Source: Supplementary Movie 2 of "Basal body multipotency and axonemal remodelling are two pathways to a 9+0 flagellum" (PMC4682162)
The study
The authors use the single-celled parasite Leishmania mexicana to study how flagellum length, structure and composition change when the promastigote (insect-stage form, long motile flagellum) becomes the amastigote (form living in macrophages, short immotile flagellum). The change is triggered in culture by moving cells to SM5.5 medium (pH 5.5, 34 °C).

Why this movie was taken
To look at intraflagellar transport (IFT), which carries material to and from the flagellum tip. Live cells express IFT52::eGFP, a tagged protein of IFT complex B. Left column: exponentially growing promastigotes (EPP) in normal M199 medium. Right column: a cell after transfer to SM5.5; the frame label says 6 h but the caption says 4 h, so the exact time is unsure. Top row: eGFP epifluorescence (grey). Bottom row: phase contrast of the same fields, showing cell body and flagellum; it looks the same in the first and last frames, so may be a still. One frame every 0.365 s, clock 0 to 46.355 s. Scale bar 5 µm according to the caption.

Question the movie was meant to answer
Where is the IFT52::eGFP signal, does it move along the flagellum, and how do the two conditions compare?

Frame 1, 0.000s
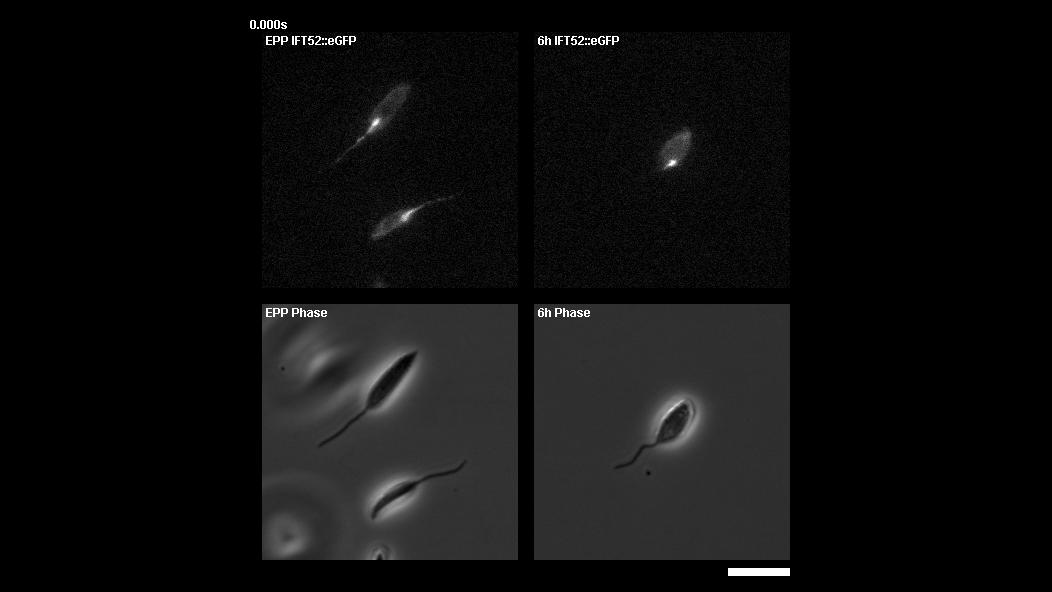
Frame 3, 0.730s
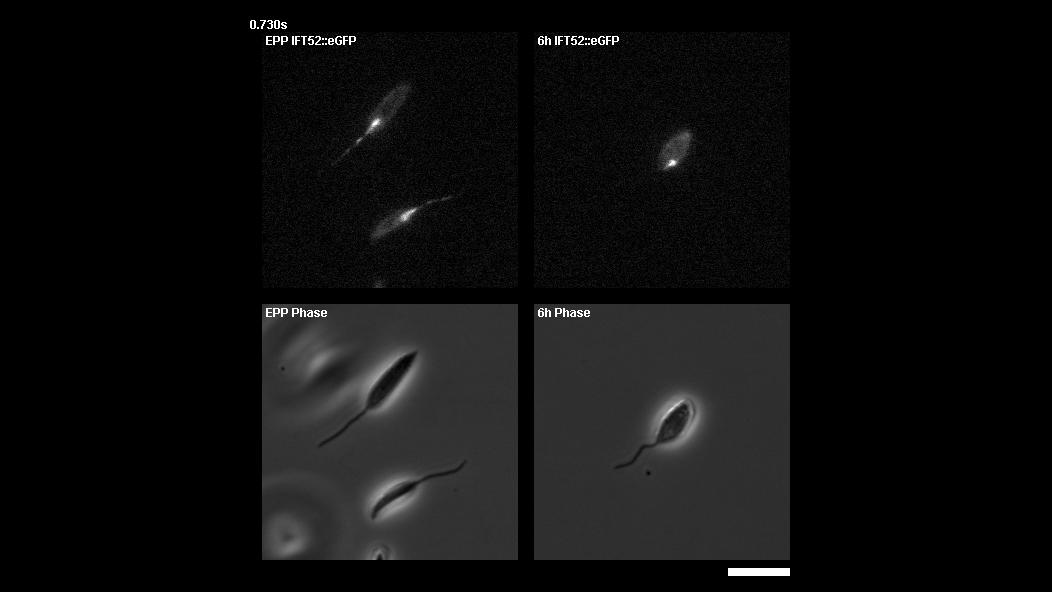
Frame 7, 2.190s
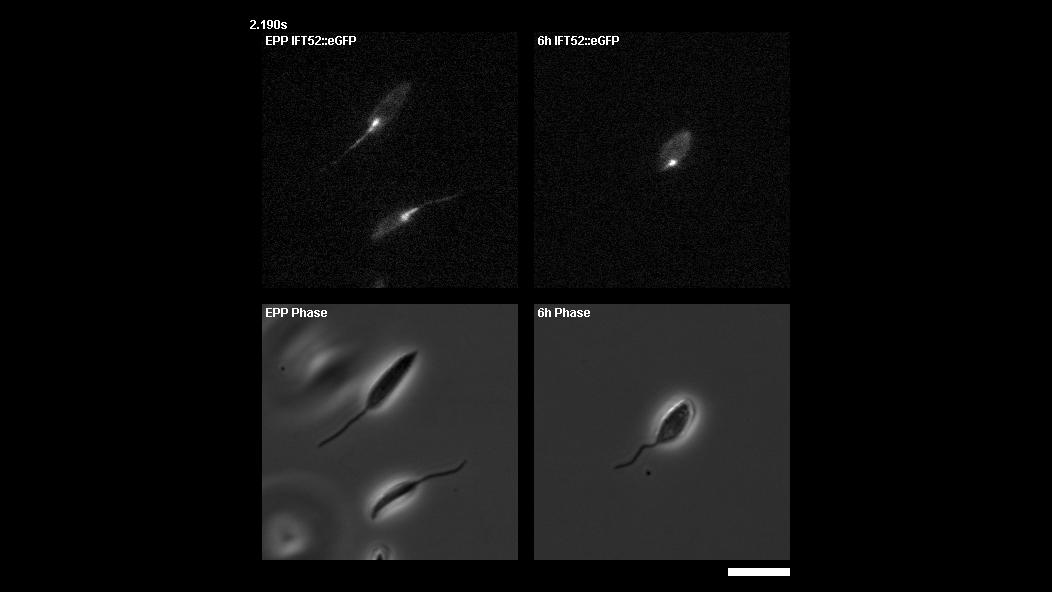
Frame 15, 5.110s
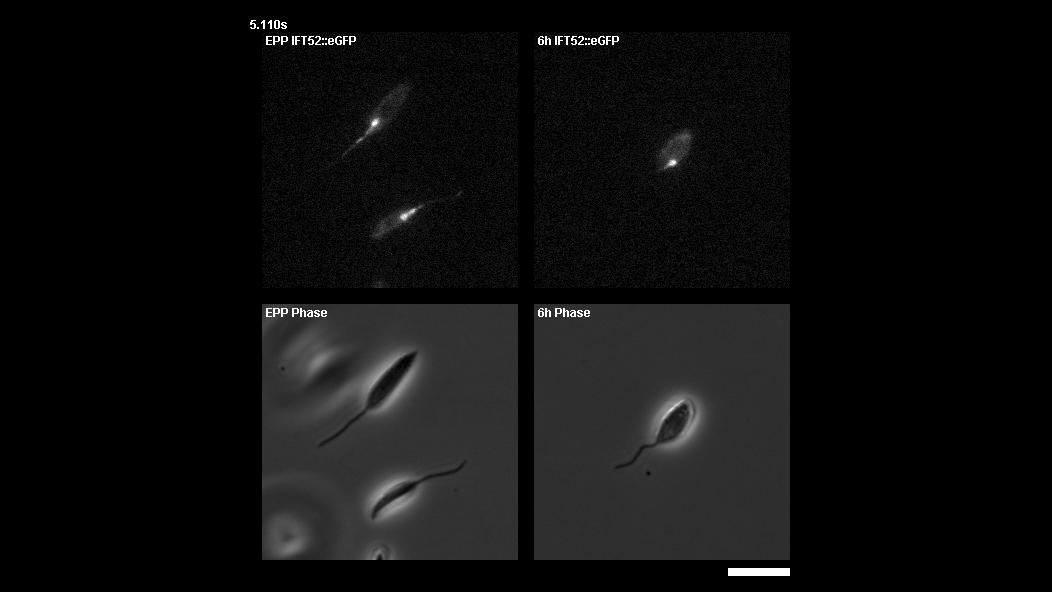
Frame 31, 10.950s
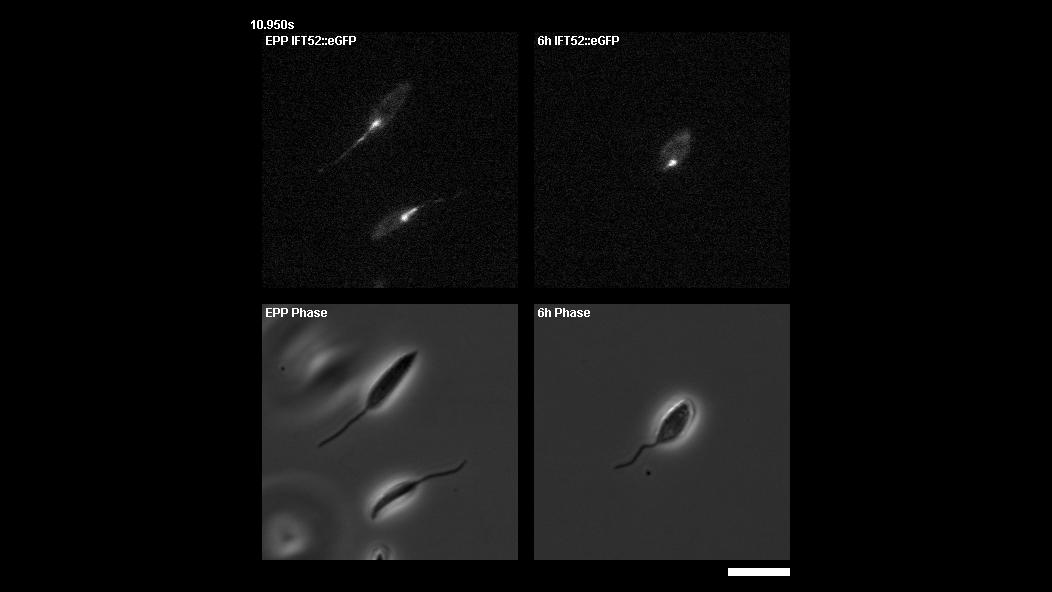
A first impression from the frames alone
The differentiating cell keeps a full basal IFT-B pool but sends no resolvable train into a flagellum that is still long. Seen in the frames: IFT52 stays concentrated at the base for all 46 s, and no patch travels along a flagellum about as long as the promastigotes'. Both promastigotes send repeated patches outward in the same time. Established elsewhere: axonemes turn over, and many flagella need IFT to keep their length. Inference: train entry or assembly may be shut off before the axoneme shortens, with IFT-B protein still present. That would make a gate at the base an early step in differentiation rather than a consequence of a short flagellum. Only one treated cell is shown, its time label is uncertain, and dim trains or a distal flagellum out of focus remain possible.

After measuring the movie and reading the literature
Transport nearly stops in flagella that are shortening
In one Leishmania cell changing to its amastigote form, a transport protein stays at the base of a still-long flagellum while no moving particle is detected along the shaft, as the source paper already reports from 42 kymographs.

What cannot be tested here comes first: one treated cell at one time cannot show whether transport stops before shortening begins, and no motor, IFT-A or gate marker was imaged. The available length data speak against the reader's order of events. By 4 h mean long-flagellum length has already fallen from about 12.4 to 7.7 µm, and old flagella of dividing cells are shorter by 2 h.

The observation itself holds. I traced each flagellum in the phase still and read fluorescence along it in all 128 frames. Both promastigotes (2 of 2) show sloping tracks; the treated cell (1 of 1) shows none. A detector for train-like motion gives 15 and 8 events in the promastigotes and none in the treated cell or on ten empty paths. Shifting the line sideways, and testing thirds of the movie separately, does not reveal trains. Promastigote kymographs dimmed to a third and laid on the treated panel's noise still give events; at a quarter most are lost. Absence is thus shown only for trains of near-normal brightness. Some measurements lean the other way: a weak averaged ridge lies along the treated flagellum, and two noise statistics slightly exceed their nulls, one of them not repeated on the ridge-centred line.

The basal pool stays. After subtracting local body signal it is 71-88% of the promastigotes' at the start and flat over 46 s, so "full" is slightly strong, and equal display gain is assumed. A fixed-threshold measure falls by half, because it includes the fading body.

The flagellum is still long: about 8.5 µm, if the bar is 10 µm as the match to Fig. 5a and the train speeds suggest.

The finding is the paper's. It reports a massive reduction of IFT particles in long flagella 4 h after transfer, with spectra for 42 against 49 kymographs, and speculates that IFT regulation drives shortening. Its figure also shows that the shut-off is incomplete: a small anterograde peak remains, and 1 of 4 example 4 h kymographs carries a moving particle. A 2018 Leishmania paper calls switching off or reducing IFT a key step. In T. brucei, old flagella without detectable IFT keep their length, so IFT loss alone may not explain shortening.

What I did not find in print is a number for the retained basal IFT52 after transfer. Mine comes from one cell. The other movie has no IFT marker.

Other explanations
1) Residual trains below detection in this cell (about 15-20%): injection misses most trains at a quarter of normal brightness, shaft signal is weakly nonzero, and Fig. 5e keeps a small anterograde peak. Against: base and body nearly as bright as EPP.
2) Distal flagellum out of focus or moved since the phase still (about 5%): the averaged ridge follows the trace, and sideways shifts of the line do not recover trains. Focus in each fluorescence frame is unproven.
3) Bleaching (under 5%): nothing in the first third either; both EPP cells still show trains in the last third.
4) Atypical cell (about 5%): n=42 in Fig. 5 points the same way.
5) Acid or heat stress, or PBS washing and poly-lysine mounting, rather than differentiation: not separable, as pH and temperature change together. Handling is described for the tagged live lines generally; culture growth argues against death of the population, not of this cell.
6) Basal spot partly autofluorescence: no untagged control. Its compactness and stability while the body fades favour IFT52.

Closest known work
Nearest: PMC4682162 (source, opened): same experiment and conclusion, IFT massively reduced in long disassembling flagella. Left as new: only a number for the basal IFT52 pool in 1 cell.
PMC6282073 (opened at passages): IFT140 deletion in L. mexicana gives short 9v flagella; says IFT movement has not been observed in the amastigote flagellum and calls switching off or reducing IFT a key step in amastigote flagellum formation. Same idea; deletion, not timed imaging.
PMC4518620 (opened, abstract): T. brucei old flagella without detectable IFT after IFT88 RNAi keep their length; induced, and shows IFT loss need not cause shortening.
PMC4003483 (opened at passages): T. brucei; GDP-locked IFT27 does not sustain IFT-B entry, dynein stays at the base; an entry control in a mutant.
PMC4518662 (opened, abstract): RP2, the basal IFT pool and a possible gate in T. brucei.
PMC6992383, PMC7017341, PMC11148470: search openings only, not opened.

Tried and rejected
First velocity stack gave 2.28 against null 1.72 in SM5.5 at 8 px/frame; dropped as frame-wide noise after common-mode subtraction and shifted-path nulls. Slight variance excess in SM5.5 did not repeat on the ridge-centred line. Saturation of the base rejected (0-5 of 113 pixels in sampled frames). Misregistration tested by lateral profiles and sideways shifts. Fixed-threshold basal sum replaced by a body-subtracted one because it mixes in body fading. Acid-pH IFT arrest in Chlamydomonas: search gave no direct match. First script failed on a missing module.

